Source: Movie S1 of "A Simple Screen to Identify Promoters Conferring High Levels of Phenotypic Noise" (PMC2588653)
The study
The authors put random genomic fragments of the bacterium Salmonella enterica serovar Typhimurium in front of a GFP gene on a low-copy plasmid, sorted the cells by fluorescence, alternating between bright and dim, and examined GFP expression from the promoters in the resulting clones.

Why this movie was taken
It follows GFP expression cell by cell as a microcolony, started from a single cell, grows and divides, so that cells can be tracked and a lineage tree drawn. GFP is driven by the promoter of fliC, a flagellin gene, carried on a plasmid (called M956 in the caption, pM968 in the methods). Green is GFP fluorescence and reports activity of this promoter; it is merged with the grey phase image, which shows all cells. Single panel, 55 frames covering 106 min, so about 2 min apart if evenly spaced. No clock or scale bar is visible in the frames supplied; the exact host strain and imaging medium are not stated for this movie. A companion movie shows a different promoter (dcm).

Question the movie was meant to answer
How does GFP expression from the fliC promoter behave over time in individual cells and their descendants as the microcolony grows?

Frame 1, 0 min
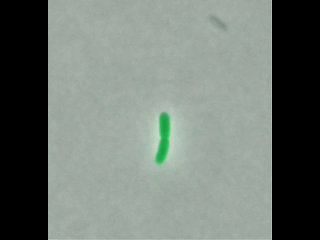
The founder is a *Salmonella* cell at the end of its division cycle, already carrying plenty of GFP made from the fliC promoter. A deep constriction at its middle marks the septum between two sister cells, still joined end to end; phase contrast cannot show whether their cytoplasms are already sealed off. Both halves are similarly bright, as expected if they shared one well-mixed pool of GFP.

fliC encodes flagellin, the filament subunit, and in other work it sits late in the flagellar cascade: FlhDC switches on the hook–basal body genes and FliA (sigma-28), and once that structure is complete it exports the anti-sigma factor FlgM, freeing FliA to transcribe fliC. Genetically identical *Salmonella* can therefore differ in flagellin expression. Here the plasmid reports promoter activity, not flagella themselves.

GFP brightness reflects synthesis minus dilution by growth, plus any degradation. If the GFP is stable, a silenced promoter would leave cells fading by roughly half per doubling, while steady brightness would require continued synthesis. The lineage will test whether sisters and their descendants keep the same state or diverge.

A separate, faint rod shows no obvious GFP. It may be a fliC-off cell, but plasmid loss, death or poor focus could also explain it.

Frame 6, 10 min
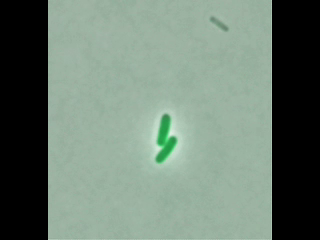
The two sisters finish separating and become independent cells, each keeping the high GFP it inherited. They first bend progressively at the septum, like a hinge, through 6 min. By 8 min their new poles have slipped past each other, so the last link gave way within about one frame interval. In related enteric bacteria, amidases split the shared septal peptidoglycan. Here, elongation against the friction of the surface probably buckled the pair and helped it slide.

Both sisters have lengthened by roughly a fifth to a quarter, so they are growing actively. Their GFP remains similar, with no sign of divergence, but both have dimmed by about a fifth. That is what growth alone would do to a fixed amount of GFP, so little new GFP seems to be appearing; bleaching or the sharpening focus could contribute.

The separate rod is now sharply focused yet still lacks obvious GFP, which makes poor focus an unlikely explanation. It has not clearly elongated, so it may be dormant or dead rather than a growing fliC-off cell.

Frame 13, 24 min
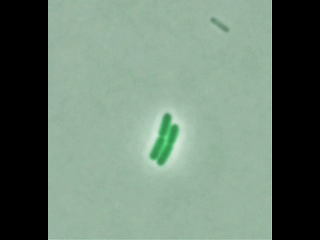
Both sisters complete most of another cell cycle and begin dividing almost together. Each has lengthened about 1.4- to 1.5-fold since 10 min, which implies a doubling time near 25 min and well-nourished cells. The longer sister pinches first, with a midcell notch visible by 20–22 min and deep by 24 min. The shorter one shows a clear but shallower constriction at 24 min. In enteric bacteria the FtsZ ring directs this septum building. Meanwhile the pair swings parallel and lies flank to flank, probably through growth and surface adhesion.

All four prospective daughters remain similarly GFP-positive, so the lineages have not diverged. Both sisters are dimmer by about a third than at 10 min, which matches their growth: the GFP made before the movie is being shared out in a larger volume, with little sign that the fliC promoter replaces it. Bleaching could contribute; the brief brightening at 16 min coincides with defocus.

The separate rod has still not elongated, strengthening the case that it is dormant or dead.

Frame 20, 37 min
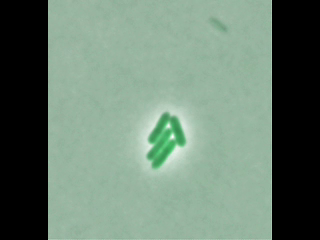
The microcolony has become four independent cells, all growing into their next cycle on a dwindling GFP concentration. The two dividing sisters bend at their septa by 26–27 min, and by 31 min their daughters have swung apart. The right-hand daughters still meet pole to pole at 31 min and slide past each other by 37 min. As in the first division, elongation pushing against surface friction probably buckles each pair once the septum weakens. The lower two daughters, which are cousins, stay flank to flank.

Each daughter has lengthened about 1.5-fold since 24 min, in line with the earlier doubling time, and none yet shows a clear new constriction.

No cell has clearly diverged in GFP; the paler middle cell probably reflects its neighbours' phase halos. Total cell length has grown almost threefold since the start, so a silenced promoter should have cut GFP to about a third. Brightness has fallen to roughly half. The cells are therefore mostly diluting old GFP, with at best modest synthesis, and slight defocus since 26 min may inflate even that remainder.

The separate rod remains non-growing.

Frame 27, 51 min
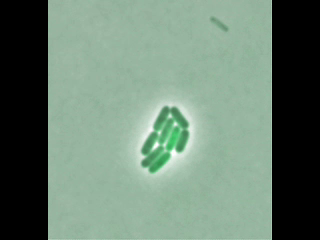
The clonal microcolony now splits into cells with different GFP levels, the first sign that fliC promoter activity varies among its members. All four cells divide, giving eight. The lowest cell is clearly notched by 41 min and the right-hand one is last, visibly pinched by 45 min. From about 43–47 min the lowest cell's two daughters stand out, the inner one first, and by 51 min the inner one is the brightest cell present.

This pair is making new GFP: from 45 to 51 min both sisters brighten by about a quarter while also lengthening by a fifth or more, which dilution cannot do. The other six hold steady or fade, most clearly along the colony's left and upper edges, as expected if they dilute old GFP with little replacement. Crowding may exaggerate the inner cell's signal, but its similarly enclosed neighbour is dimmer and its bright sister lies at the colony edge. More free FliA in their mother or in the pair is a likely cause; plasmid copy number could also contribute. The pair's aunt, the right-hand cell, produced dimmer daughters, so close kin can differ.

The separate rod remains non-growing.

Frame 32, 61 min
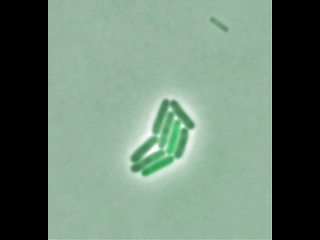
The bright sisters' burst of fliC expression peaks and then gives way to dilution, although both stay well above the rest. All eight cells lengthen about 1.3- to 1.4-fold with no new division, so growth alone would cut stable GFP to roughly three-quarters if synthesis stopped. The inner sister brightens until about 53–55 min and the outer one until 55–57 min, so new GFP is still appearing faster than volume is added. After that both dim about as fast as they grow, which suggests that synthesis has slowed or stopped. The burst therefore lasted only about 10–15 min, and GFP maturation would make it trail the transcription behind it. Most of the other six lose about a quarter of their brightness, as expected when old GFP is diluted with little replacement.

Bright and dim cells elongate similarly, so different growth rates are unlikely to explain the gap. The gap now outlasts the burst because stable GFP records past transcription.

Meanwhile the three lower cells swing outward about the junctions with their sisters, most visibly after 55 min, probably because elongating neighbours push against surface friction. The separate rod still does not grow.

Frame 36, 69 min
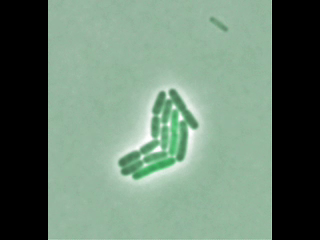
The colony enters its next round of division while its cells remain bright or dim according to their family. Four dim cells septate in sequence: the upper-left cell is notched by 63 min and nearly parted by 65 min, and the inner dim cell and two lower dim cells are clearly pinched by 67 min. The upper-right cell follows at 69 min; its sister, the short right-hand cell, shows no clear notch. That pair came from the last cell to divide, so its delay fits its later birth.

The bright sisters also lag, with at most a faint notch in the inner one, although they lengthen about as much as the dim cells (roughly 1.25- to 1.3-fold). They are therefore not growing slowly; ordinary variation in septation timing is enough to explain this, and their fluorescence may mask shallow notches.

The inner bright cell dims by about a seventh, close to what growth alone would do, so its promoter is probably off or nearly so. The outer one holds its level, which allows for some residual synthesis or late GFP maturation. The dim cells' daughters all stay dim, with none visibly reactivated; paler inward-facing daughters probably reflect halos. The separate rod remains non-growing.

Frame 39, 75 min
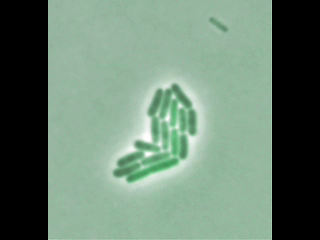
The colony passes its unequal GFP stocks through another division. The inner bright cell, barely notched at 69 min, is deeply pinched by 71 min and split by 73 min. Both daughters inherit raised GFP and stay above their dim neighbours, although the upper one looks paler. That difference could reflect halos as much as unequal promoter activity. The right-hand cell septates just behind it, and its daughters remain dim, so no silenced branch has visibly reactivated.

The outer bright cell is now the only one of the eight without a clear division. It has still lengthened about 1.1-fold, so septation is delayed rather than growth. It loses about a quarter of its brightness in these 6 min, more than growth alone would dilute, so little new GFP is appearing there either; focus or changing halos may exaggerate the drop. The bright lineage now seems to be living mainly on GFP made earlier.

Elongation keeps rearranging the colony: one lower dim daughter breaks from its sister and swings outward by 71 min, while the upper-right pair hinges, folding one daughter against the right-hand cells. The separate rod remains non-growing.

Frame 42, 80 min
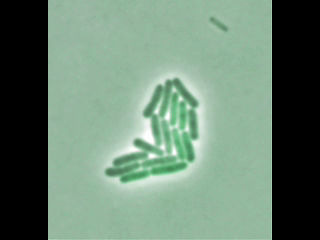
The last holdout of the eight divides, completing a round that gives 16 cells, while a dim branch starts to make GFP again. The outer bright cell is notched by 77 min and split by 79–80 min. Its inner daughter is longer, roughly 37 to 27 in relative length, so the septum lay off-centre, yet both are similarly bright, as expected when they share one GFP pool. That pool is fading about as fast as the cells grow, so the daughters inherit old GFP rather than an active promoter. The inner bright cell's daughters also fade slightly.

The right-hand pair, dim until 77 min, brightens through 79 and 80 min, by about half in both sisters, while the edge cell beside them barely changes. Since they also lengthen, dilution cannot explain this: the fliC promoter has probably switched on again, and GFP maturation means it did so some minutes earlier. The sisters separated at about 73 min yet rise together, which points to a cause inherited from their mother. Shifting halos may add a little.

Bright and dim cells keep elongating, spreading the lower arm outward. The separate rod remains non-growing.

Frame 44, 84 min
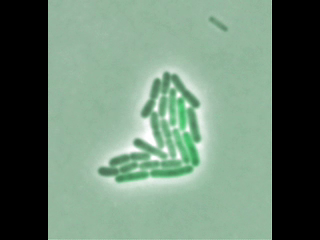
The reactivated right-hand branch accelerates its fliC expression. Both sisters brighten through 82 and 84 min to become the brightest cells present, nearly doubling their signal in 4 min, while the cell pressed against them on the colony edge gains only slightly, as stray light from them would cause. A colony-wide exposure change therefore cannot explain it. Crowding halos may exaggerate the glow, notably in the lower sister's inward end. Because the sisters rise nearly together, transcription probably resumed in their mother or was triggered by something both inherited, perhaps freed FliA, with GFP maturation delaying the signal.

The older bright lineage shows no such rise. The inner bright cell's daughters and the outer pair stay at the moderate level they had at 80 min, well below their peak; the inner pair now lies beside the bright sisters, whose glare may hide further dilution. The fliC state is therefore inherited for a while but reversible.

About half of the 16 cells, all dim, have divided or are pinching. The moderate and bright cells were mostly born later, so their lag need not reflect a cost of expression.

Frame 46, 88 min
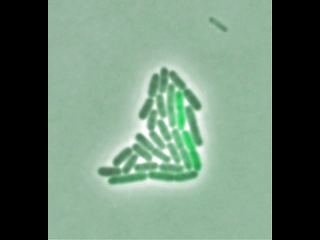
The reactivated branch keeps its fliC promoter strongly on and carries that state into division. Both right-hand sisters lengthen by roughly a tenth yet grow brighter through 86 and 88 min. Growth alone would dilute their GFP, so new fluorescent protein must be appearing faster than volume is added, although maturation of GFP made earlier may supply part of it. The lower sister is clearly pinched at 88 min and the upper shows a faint midcell band, so strong expression does not block septation. The lower sister's two halves look unequal, but they shared one cytoplasm until very recently, so halos are the likelier cause.

No dim neighbour follows, including the long edge cell beside them, which argues against a signal spreading through the colony. The older bright lineage shows no comparable rise: its outer pair stays moderate, with the longer cell now notched, while the lower of the faded inner pair is also dividing.

Several dim pairs part and fan outward, and the long diagonal cell splits by 88 min. The separate rod remains non-growing.

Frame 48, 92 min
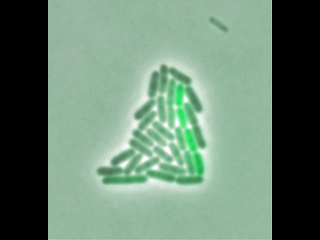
The reactivated branch passes its high fliC state to a second generation. The lower right-hand sister splits by 90 min and the upper by 92 min, giving four bright cells. Their combined length rises by roughly a tenth while the inner three also brighten by about a fifth or more, so new GFP is still appearing faster than growth dilutes it. The outermost of the four is about a quarter duller than its sister, as its half was before separation. Edge cells of the companion dcm colony also look about a fifth dimmer than interior ones, so position is a likelier cause than fresh divergence.

The long dim edge cell beside them also divides, and both daughters stay dim. Expression thus continues to follow ancestry rather than contact. On the other side, the once-bright inner lineage probably now numbers four cells. They are a little brighter than dim cells farther away, but light from the bright branch may account for part of that.

The colony reaches 31 cells: only the lower-left long cell, from the outer bright pair, has not divided. It has lengthened by about 1.15-fold, so septation again lags growth. Its divided sister's daughters remain only moderately bright, with no reactivation. The separate rod remains non-growing.

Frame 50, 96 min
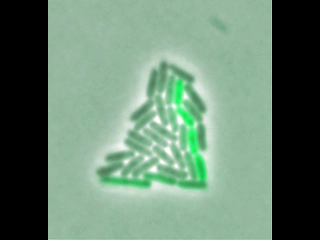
A second branch appears to renew fliC promoter activity: the outer lineage that was bright at 51–80 min. Its undivided long cell and its sister's two daughters, lined along the lower edge, all brighten at 94 min and again at 96 min, to nearly twice their 92-min level, the cell nearest the reactivated branch least. Other edge cells away from the bright cells stay dim, so the rise follows ancestry. Because these relatives have been separate since about 80 min, a near-simultaneous rise suggests an inherited regulatory state, perhaps FliA freed from FlgM, with GFP maturation adding delay. A focus shift, shown by the blurred separate rod, probably exaggerates the change.

The four right-hand bright cells lengthen by roughly a tenth and brighten, including the duller outermost one, so synthesis still outpaces dilution. The inner three now reach the brightest level the display can show, so whether the four differ can no longer be judged.

The long cell elongates another 1.1-fold or so without a clear septum. Being unusually long has not stopped its growth or GFP production.

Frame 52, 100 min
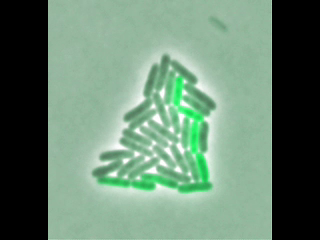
The second reactivated branch completes its delayed division and keeps its fliC promoter on. Its long cell pinches off-centre by 98 min and looks split by 100 min, bringing the colony to 32 living cells. The outer daughter is roughly 1.3 to 1.4 times longer, yet both are similarly bright, as expected when one mixed GFP pool is partitioned by volume, so unequal division changes GFP amount more than concentration.

The branch's four cells look duller at 98 min, when the separate rod is in sharp focus, then brighter at 100 min, so that dip is probably focus rather than promoter switching. Even at 98 min the long cell is about half again as bright as in the equally sharp view at 92 min, although it has grown, so the accumulation is real. The cell nearest the older reactivated branch, the weakest responder at 96 min, is now clearly brighter too.

The four right-hand bright cells lengthen about 1.1- to 1.2-fold. The inner three sit at the display's ceiling and cannot be judged, but the outermost one, still within range, holds its level while growing, which implies continued synthesis. Dim neighbours elongate and fan outward too, but none visibly joins in.

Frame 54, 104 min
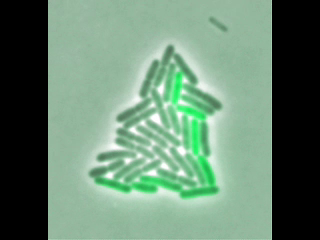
The fliC-off cells enter the sixth round of division while the eight GFP-positive cells keep growing with their promoter probably still on. About half a dozen dim cells septate, led by the lower-left edge cell, already pinched at 102 min. By 104 min the topmost cell, its left-hand neighbour and several cells in the left and lower interior look split or deeply constricted, and other dim cells are notched. Their lead fits their earlier births, at about 84–88 min, so it is no evidence that fliC expression slows the cell cycle.

No GFP-positive cell shows a clear septum, though fluorescence could hide shallow ones. The lower-edge branch lengthens by roughly a tenth and holds its signal even though the separate rod is now sharp. Its cells are about two and a half times as bright as in the equally sharp view at 92 min, so the rise is real GFP accumulation and synthesis is keeping pace with growth. The right-hand cells also lengthen; most are too bright for the display to show a change.

The new dim daughters remain dim; paler inward-facing halves probably reflect halos.

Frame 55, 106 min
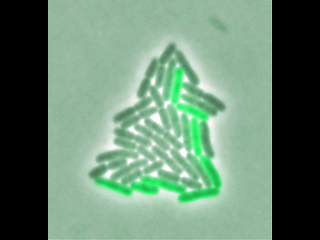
The fliC-off cells keep working through their sixth division while both fliC-on branches stay on. Two long dim cells in the middle of the colony and the one running down from its upper left now show clear gaps between their daughters, and the upper-left edge pair bends at its septum as it parts. Every new dim daughter stays dim, and those at the edge far from the bright branches are now about as dark as the separate rod.

None of the eight GFP-positive cells has clearly divided, although they still lengthen slightly. The lower-edge branch looks brighter, but the separate rod has blurred again, so focus may account for this last step.

Across the movie, a uniformly bright founder gave cells that mostly faded as growth diluted their GFP. Against this decline, three bursts of accumulation appeared: a short one in two sisters at about 43–57 min, then sustained ones in the right-hand branch from 79 min and in the lower-edge branch from 94 min. fliC promoter activity therefore switches reversibly and stays correlated among close relatives for about a generation or more. Fluctuating free FliA or upstream flagellar regulators probably underlie this, though plasmid copy number is not excluded.

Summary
Each *Salmonella* cell's GFP level reflects recent fliC promoter activity, minus dilution by growth. Known work places fliC late in the flagellar cascade, where FliA transcribes it once freed from FlgM.

The founder was GFP-rich and nearly divided at 0 min. Its descendants grew with a doubling time near 25 min, reaching eight cells by 51 min, 16 by 80 min and 32 by 100 min. At first GFP fell in step with growth: by a fifth at 10 min and by nearly half at 24 min, as if the fliC promoter were almost silent. Most lineages went on fading, and the dimmest edge cells ended about as dark as the separate rod, which never grew.

Three bursts interrupted this. Two sisters, daughters of the lowest cell, gained GFP at about 43–57 min and then faded as they grew. From 79 min a dim right-hand pair brightened steeply and passed the state to four daughters by 92 min. From 94 min the outer sister's descendants, which had faded to moderate brightness, brightened again along the lower edge. At 106 min these eight cells were bright and all others dim.

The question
Yes for this colony: expression comes in bursts and is heterogeneous, reversible and correlated within families. The frames at 24, 53, 80, 92 and 104 min show it best. Brightening during growth requires new fluorescent GFP, so dilution alone cannot explain the bursts. Fading at the rate of growth points to little or no synthesis between them. Fading is not a general effect of the imaging: in the companion dcm movie, brightness per cell area holds roughly steady while the colony grows about 20-fold, with no comparable on and off families.

Promoter switching times are blurred by GFP maturation, focus and halos, and the brightest cells reach the display's ceiling from about 96 min. One colony gives no rates, and plasmid copy number is not excluded. Other work finds fliC-on and fliC-off cells together in *Salmonella* cultures, through a switch formed by FliZ and YdiV upstream of FliA [PMC4173784]; this movie does not test that mechanism.

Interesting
1. Relatives activated nearly together after separating: the right-hand sisters at 79–80 min, apart since about 73 min, and three lower-edge cells at 94–96 min, in lines apart since about 80 min. They may inherit a slow upstream step, such as flagellar assembly. Fairly sure of the rises, less of the cause. Test with a chromosomal fliC reporter plus a second-colour hook–basal body reporter, with and without flgM.

2. All three bursts fall in descendants of the same half of the founder. This could mean longer memory, but random choice of two of the eight cells at 51 min would put both late bursts in one half about 43% of the time. Low confidence; test by comparing kinship across many trees.

3. The lower-edge lineage repeatedly divided late: its ancestor at 79–80 min, then its long cell at 98–100 min, while still elongating. Both delays came when GFP was fading or only just rising again, and the right-hand bright cells divided readily at 90–92 min, so ordinary variation is likelier than a cost of expression. Other work found no significant difference in regrowth between fliC-on and fliC-off cells [PMC8546535]. Low confidence; test by comparing birth-to-division times of on and off cells, with a constitutive-GFP control and an FtsZ marker.

